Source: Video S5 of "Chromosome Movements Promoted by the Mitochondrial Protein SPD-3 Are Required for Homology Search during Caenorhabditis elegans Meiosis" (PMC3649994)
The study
The authors ask how the mobility of chromosome ends at the nuclear envelope relates to homolog pairing in early meiotic prophase. They film a nuclear envelope marker in the germ lines of living worms of several genotypes and treatments.

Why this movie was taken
It is the sun-1(jf18) mutant, to be compared with wild type and with another mutant filmed the same way. The worms express SUN-1::GFP carrying the G311V change. SUN-1 is an inner nuclear envelope protein; in early meiosis it gathers into aggregates where chromosome ends attach. Single panel, one channel in greyscale: bright signal is SUN-1::GFP. The nuclei filmed are in the transition zone (leptotene-zygotene). Adult hermaphrodites were mounted in levamisole on an agarose pad. Sections 1 µm apart through the whole depth of the nuclei were taken every 5 s for about 6 min; the methods describe movies made from maximum intensity projections. Scale bar 15 µm; no clock is printed.

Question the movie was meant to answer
How do the SUN-1::GFP aggregates in these nuclei behave over time in this mutant?

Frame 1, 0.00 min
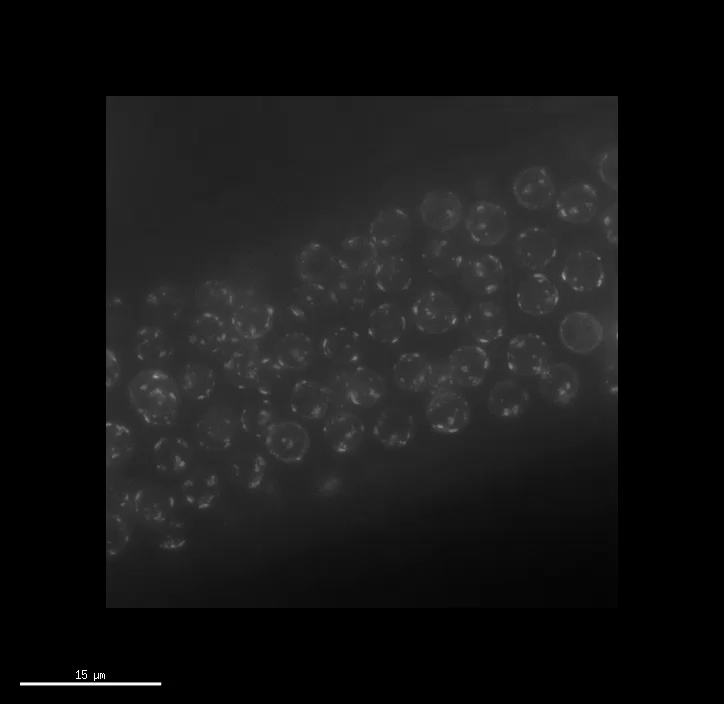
The nuclei filmed here share the syncytial cytoplasm of the worm gonad and are in early meiotic prophase, when each chromosome must find its homolog. From other work, chromosome ends carrying pairing centres attach to the inner nuclear envelope, where SUN-1 gathers. SUN-1 reaches across the perinuclear space to the KASH protein ZYG-12, which engages dynein and microtubules outside. In wild type, this bridge lets cytoplasmic forces drive chromosome ends along the envelope, so SUN-1 aggregates travel, meet and separate, which is thought to help homologs meet and be tested. G311V lies in the SUN domain and is thought to weaken the link to ZYG-12, so the movie asks whether aggregates still move when force transmission is impaired.

The mutant protein still reaches the envelope and still aggregates: most nuclei, roughly 4 µm across, carry several SUN-1::GFP foci or short patches on a faint envelope rim. Foci over nuclear centres probably sit on the upper or lower envelope, flattened by projection. Some nuclei have patches spread around much of the rim, others mainly on one side. One nucleus has an almost even rim without clear foci, so it is probably not in the same meiotic state. Mobility cannot be judged from a single frame.

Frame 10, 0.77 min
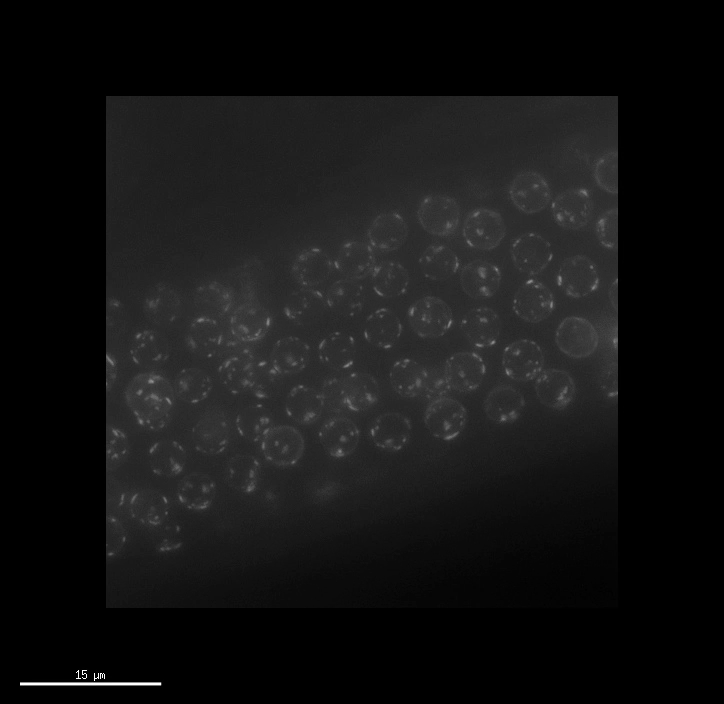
Over these 46 seconds most SUN-1 aggregates hold their places on the envelope, which suggests that the chromosome ends beneath them are not being driven far. Whole nuclei shift together by about 0.6 µm, and the focus-free nucleus shifts with them, so this is movement of the gonad or worm and not force on the attached ends. Relative to their own nuclei, many patches stay put: nuclei with aggregates gathered on one side keep them there, and rim patches remain as separate arcs.

Small shifts do occur. In a few nuclei, foci over the centre change spacing, and one nucleus brings two bright foci close together. These could be local diffusion, weak residual pulling through SUN-1/ZYG-12, or slight nuclear rotation under projection. I see no clear long run along the envelope and no lasting fusion. This fits weakened coupling to dynein, but needs wild type for comparison.

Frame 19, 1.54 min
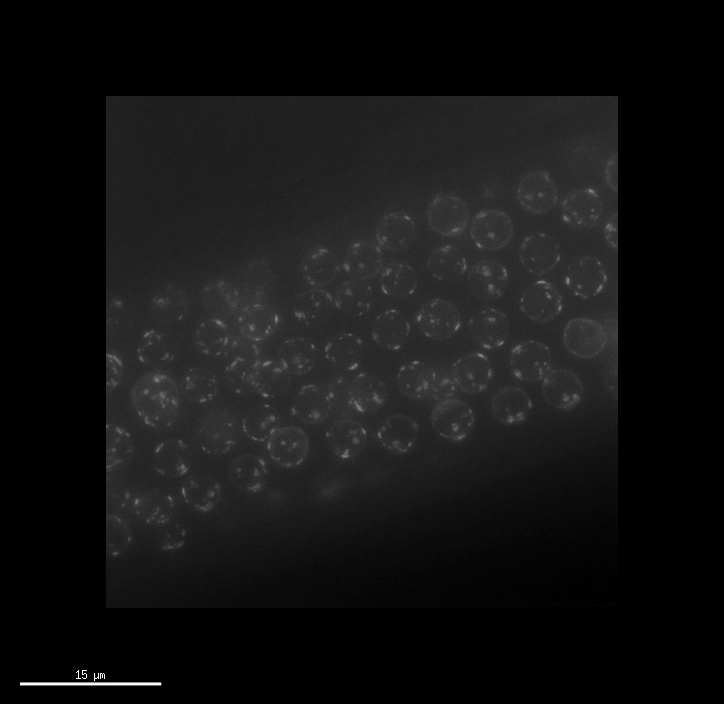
SUN-1 aggregates keep rearranging only locally, so the chromosome ends beneath them seem to be jostled more than carried across the nucleus. Relative to their neighbours, aggregates that can be followed through this interval end a median of about 0.25 µm from where they began, and nine in ten within about 0.6 µm. The gonad is still drifting, by about 0.8 µm at one end of the field and 0.6 µm at the other. The focus-free nucleus drifts too, so this motion is not force on attached ends.

Within their own nuclei, the clearest case of stability is two neighbours near the gonad edge, whose foci stay clustered on the same side throughout. A few nuclei are less quiet. In one mid-gonad nucleus a compact off-centre group gives way to several smaller, more spread foci; in another a bright focus jumps roughly 0.8 µm toward the rim and most of the way back within about 10 s. Foci also approach neighbours without clearly merging for good. Diffusion in the membrane, residual SUN-1/ZYG-12 pulling or nuclear rolling could each cause this, and projection makes it hard to choose. Partial rather than complete loss of force transmission remains plausible.

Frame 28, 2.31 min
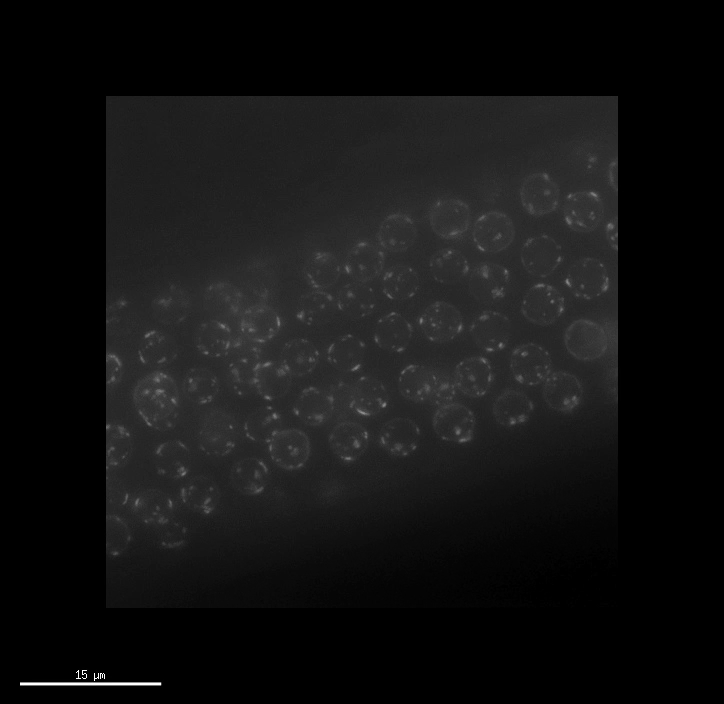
SUN-1 aggregates go on making short excursions, and over this interval none clearly crosses a nucleus. A useful tracer is a nucleus near the upper gonad edge with one prominent focus over its centre. That focus stays over the central region but is not still: in the last 15 s it shifts about 0.8 µm relative to two patches on the same nucleus's rim, which keep their places. A neighbour on that edge shows a similar excursion early on, when one of its two central foci moves about 0.8 µm away from the other within 10 s. Such isolated shifts are hard to explain by rolling of the whole nucleus. The two neighbours at the opposite edge still keep their foci clustered on the same side. Gonad drift has slowed to about 0.2-0.4 µm, so it confuses these comparisons less.

Other nuclei rearrange too. In one, foci over the centre fade or spread while a group at the rim persists; in another, a compact off-centre group gives way to an elongated arc along the rim. The arc could be several attached ends lying side by side, or patches tilted into edge-on view as the nucleus rolls, so I would not call it fusion. Most chromosome ends therefore seem confined, with occasional faster shifts, consistent with weakened SUN-1/ZYG-12 pulling, though diffusion could contribute.

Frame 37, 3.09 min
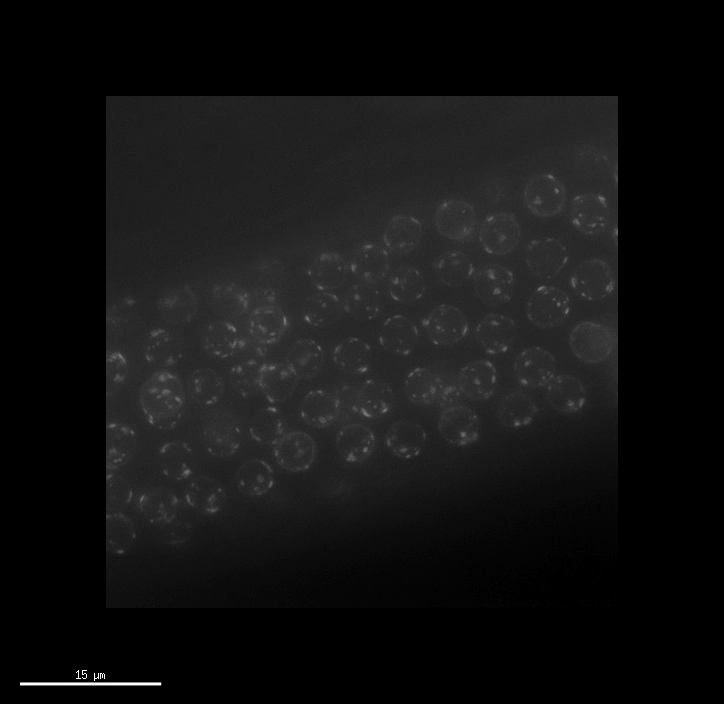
SUN-1 aggregates still make local excursions, and no long, directed run of chromosome ends is evident. The shared drift has picked up again to about 0.7 µm, and the focus-free nucleus moves with its neighbours, so its slowing in the last interval was only temporary.

Against that drift, the two neighbours at the gonad edge keep their foci on the same side, and the single-focus tracer nucleus still has a focus near its centre. A more mobile nucleus along that same edge reshuffles: its two central foci take several arrangements, briefly appearing elongated and close together, before the brightest signal ends up near the rim. The displacement is about a micrometre, with no lasting fusion resolved. Stationary and shifting foci in adjacent nuclei argue against drift alone. Residual SUN-1/ZYG-12 pulling, diffusion or nuclear rolling remain possible.

Foci newly visible inside another nucleus, in a crowded region, could come from an overlapping nucleus in the projection, so I would not count them as newly assembled aggregates.

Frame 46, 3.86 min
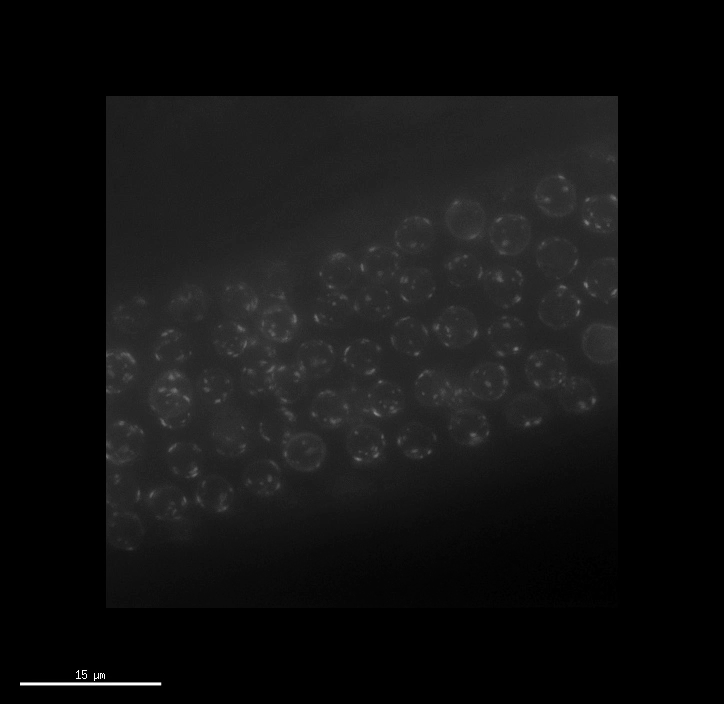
SUN-1 aggregates still mostly rearrange within short distances of the envelope, so most chromosome ends seem able to move but not to travel far. This is the largest shared drift so far, about 1 µm along the gonad. The focus-free nucleus is carried with the others and now reaches the edge of the field, so this displacement says nothing about force on chromosome ends.

The clearest excursion is in the tracer nucleus: its central focus shifts about 0.8 µm toward one side within 10 s, near 3.7 min, while the patches on its rim stay put. The focus therefore moved relative to its own nucleus, at about 80 nm/s, and neither drift nor rolling of the whole nucleus accounts for it. Residual pulling through SUN-1/ZYG-12 is a likely cause, but a single release or diffusive step could look the same.

The two gonad-edge neighbours still keep their foci on the same side, now for nearly four minutes. Two nuclei farther down that edge each keep a prominent focus, one of them within about 0.2 µm, while smaller foci become visible beside it. In another nucleus, foci that lay inside the outline are replaced by signal mostly along one rim. Confined motion with occasional faster shifts fits weakened, perhaps incomplete, SUN-1/ZYG-12 coupling.

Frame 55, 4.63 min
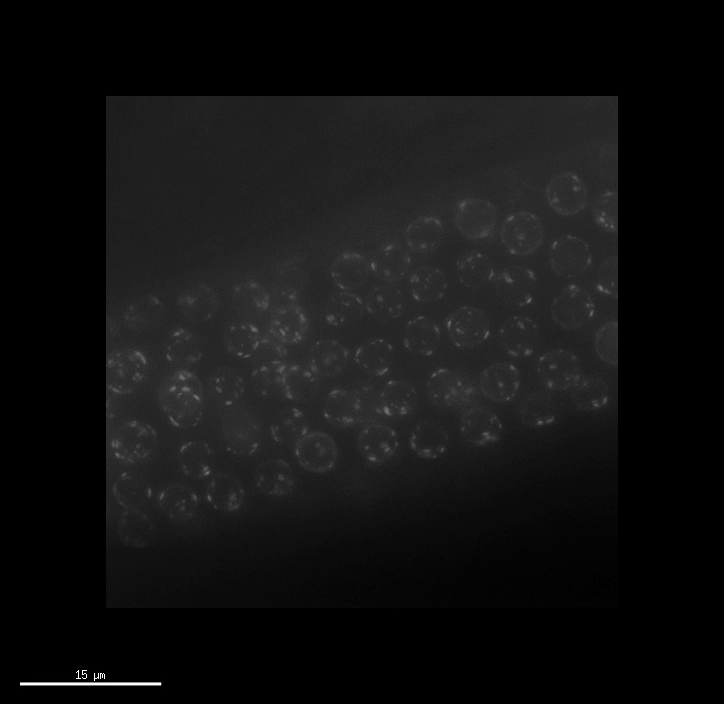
SUN-1 aggregates still shuffle locally, and none makes a clear run across a nucleus, so the attached chromosome ends remain confined. Shared drift along the gonad now reaches about 1.2 µm, the largest so far. The focus-free nucleus is carried partly out of the field, but nuclei across the gonad move by nearly the same amount, which still marks the drift as gonad or worm movement.

The two gonad-edge neighbours keep their foci on the same side after more than four and a half minutes. A nucleus near that edge keeps a small group of foci over its centre while its rim signal weakens, so aggregates may be repositioning or the nucleus may be tilting.

In the crowded region, foci form a line between nuclei for much of the interval, then appear spread around a rounder nuclear outline. This probably reflects a nucleus turning, deforming or changing its overlap with neighbours in projection, and I would not read it as aggregates travelling. Residual SUN-1/ZYG-12 pulling and diffusion both remain possible for the smaller movements.

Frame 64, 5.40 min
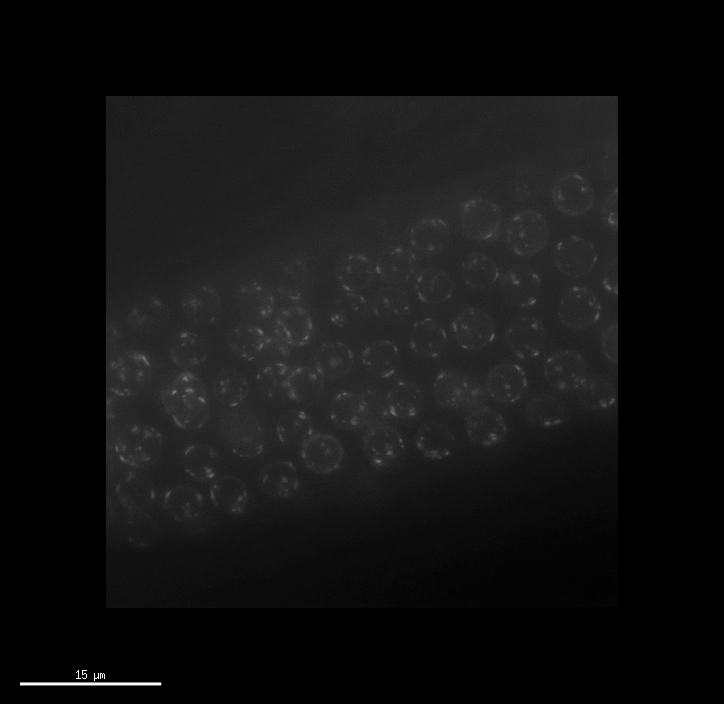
SUN-1 aggregates remain confined late in the recording, with chromosome ends apparently shifting over short stretches of envelope rather than travelling around it. Shared drift slows to about 0.5-0.7 µm and again carries the nuclei together, so it reflects the gonad or worm.

A mid-gonad nucleus shows the stable behaviour well: two foci near its centre and the arcs along one rim keep nearly the same arrangement throughout. The tracer nucleus retains its central focus, which steps about 0.5 µm to one side near 5 min and then stays there. The two gonad-edge neighbours still hold their foci on the same side, although one has now drifted against the edge of the field. A nearby nucleus differs: its off-centre group of short arcs spreads into separate foci and then weakens, while patches persist on its rim. Those aggregates may have moved apart, or the nucleus may have rolled.

Neighbouring nuclei therefore differ in mobility, but none shows a clear long run or lasting fusion. This fits impaired, perhaps incomplete, force transfer through SUN-1/ZYG-12. Diffusion could explain the small shifts, and runs that reverse within 5 s would be missed.

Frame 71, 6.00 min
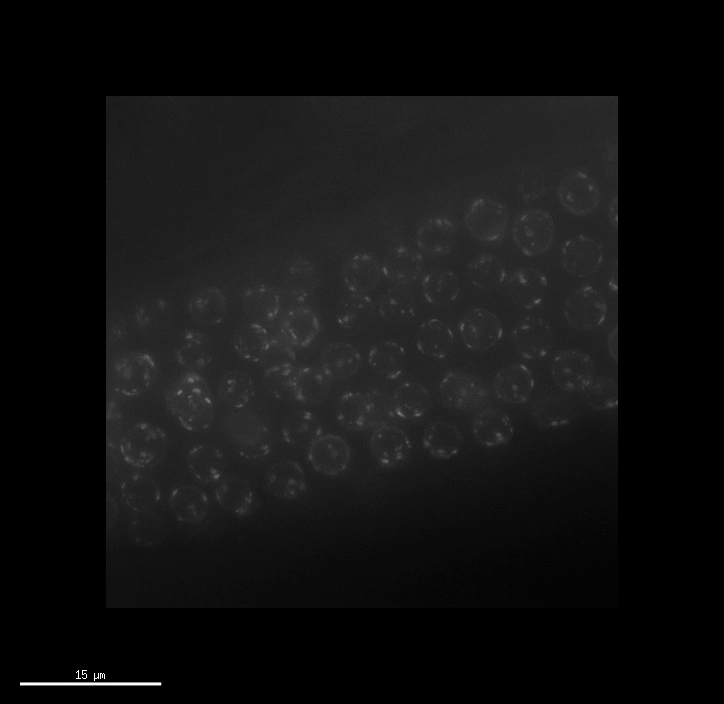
SUN-1 aggregates end the recording as they began it, shifting over short stretches of envelope without carrying chromosome ends across the nucleus. Nuclei drift together by about 0.7 µm, again as gonad or worm movement.

The oval profile with the brightest patches gives clear evidence, although it is probably two nuclei overlapping in the projection: a rounder nucleus whose envelope curves across the oval, and a second one below it that shows only as a crescent. In the first, the upper cluster, two flanking foci and central patches keep nearly the same layout, with only small shifts among the central ones; the rim arcs of the second also hold, so neither rolling nor long runs is evident there. The tracer nucleus also keeps its central focus. In the crowded region, one nucleus changes from grouped foci on one side to patches spread around its rim; local movement, rolling or overlap could explain this.

Across six minutes, aggregates form but stay mostly confined, with no lasting fusion resolved. Probably G311V weakens SUN-1/ZYG-12 force transfer without abolishing all motion. Earlier work found restrained, oscillating aggregates with no exchange between them, and nonhomologous synapsis, in worms carrying the same SUN-1(G311V)::GFP (PMC2991264). Poor chromosome-end mobility could help explain failed pairing, but this movie does not test pairing.

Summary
In early meiosis, chromosome ends attach to the inner nuclear envelope where SUN-1 gathers. From other work, SUN-1 binds ZYG-12, which passes dynein and microtubule forces to those ends. Here the mutant SUN-1::GFP already forms several foci or short patches per nucleus at 0.00 min, so reaching the envelope and aggregating do not require full SUN-domain function. Through 6.00 min the aggregates mostly shift locally: relative to their neighbours, those that could be followed end a median of about 0.2 µm away after one minute, nine in ten within about 0.6 µm, and a median of about 0.4 µm away after four minutes. This slow growth suggests confinement, although it counts only aggregates that stayed traceable. I saw no clear long run or lasting fusion. Neighbours differ: the tracer nucleus keeps a focus over its central region, with excursions up to about 0.8 µm, while others reshuffle. The gonad or worm also carries all nuclei about 4-5 µm, mostly after 3.09 min, which is not force on chromosome ends.

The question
In this mutant the aggregates persist as several separate foci and patches per nucleus and rearrange locally, without evident long-range travel or stable coalescence. Motion is clearly reduced. Followed the same way, aggregates in the paper's wild-type movie and untreated control move a median of about 0.6 µm in one minute, with roughly a fifth to a quarter or more going beyond 1 µm, against about 0.2 µm and 1-2% here. They also move less than in the spd-3 mutant (about 0.3-0.4 µm), and only a little more than in worms given 0.1 mM azide for 5 hours (about 0.14 µm). This is one movie per condition, in two-dimensional projection, so the ratios are approximate. Earlier tracking of SUN-1(G311V)::GFP also found weak local oscillation and no exchange between aggregates (PMC2991264). The loss of movement is probably due to impaired SUN-1/ZYG-12 coupling, which the movie does not report directly. It cannot separate residual pulling from diffusion, or always from nuclear rolling, and runs that reverse within 5 s would be missed. Pairing is not shown.

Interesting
1. Several nuclei along the lower gonad edge keep foci on the side facing the gonad surface (0.00-6.00 min, or until they leave the field); in the clearest, the centre of the signal lies about 0.5-1.3 µm toward that surface. Most nuclei at the upper edge lean more weakly toward their own surface, and inner nuclei show no common direction. Microtubules or attached chromosomes may be polarised there, or the aggregates may simply have stayed put. Confidence: moderate for the pattern, low for the cause. Test: score foci angles in 3D against the gonad axis, with tubulin labelled and after microtubule depolymerisation.

2. One nucleus has an even SUN-1 rim without clear foci, and stays so until it leaves the field. The wild-type movie also contains many nuclei with even rims and few or no foci, so this one may be a normal nucleus at another stage, or out of step with its neighbours. Confidence: high for the pattern, low for its identity. Test: stain for phosphorylated SUN-1, pairing-centre proteins and axis proteins.

3. Rare aggregates make faster excursions. The tracer focus shifts about 0.8 µm in 10 s near 3.7 min while its nucleus's rim patches stay put, and a neighbour's focus does the same near 1.6 min. Some SUN-1/ZYG-12 links may still carry force, or a tethered end may slip free. Confidence: high for the tracer's shift, low for the cause. Test: film faster in 3D, with and without dynein depletion in the mutant.

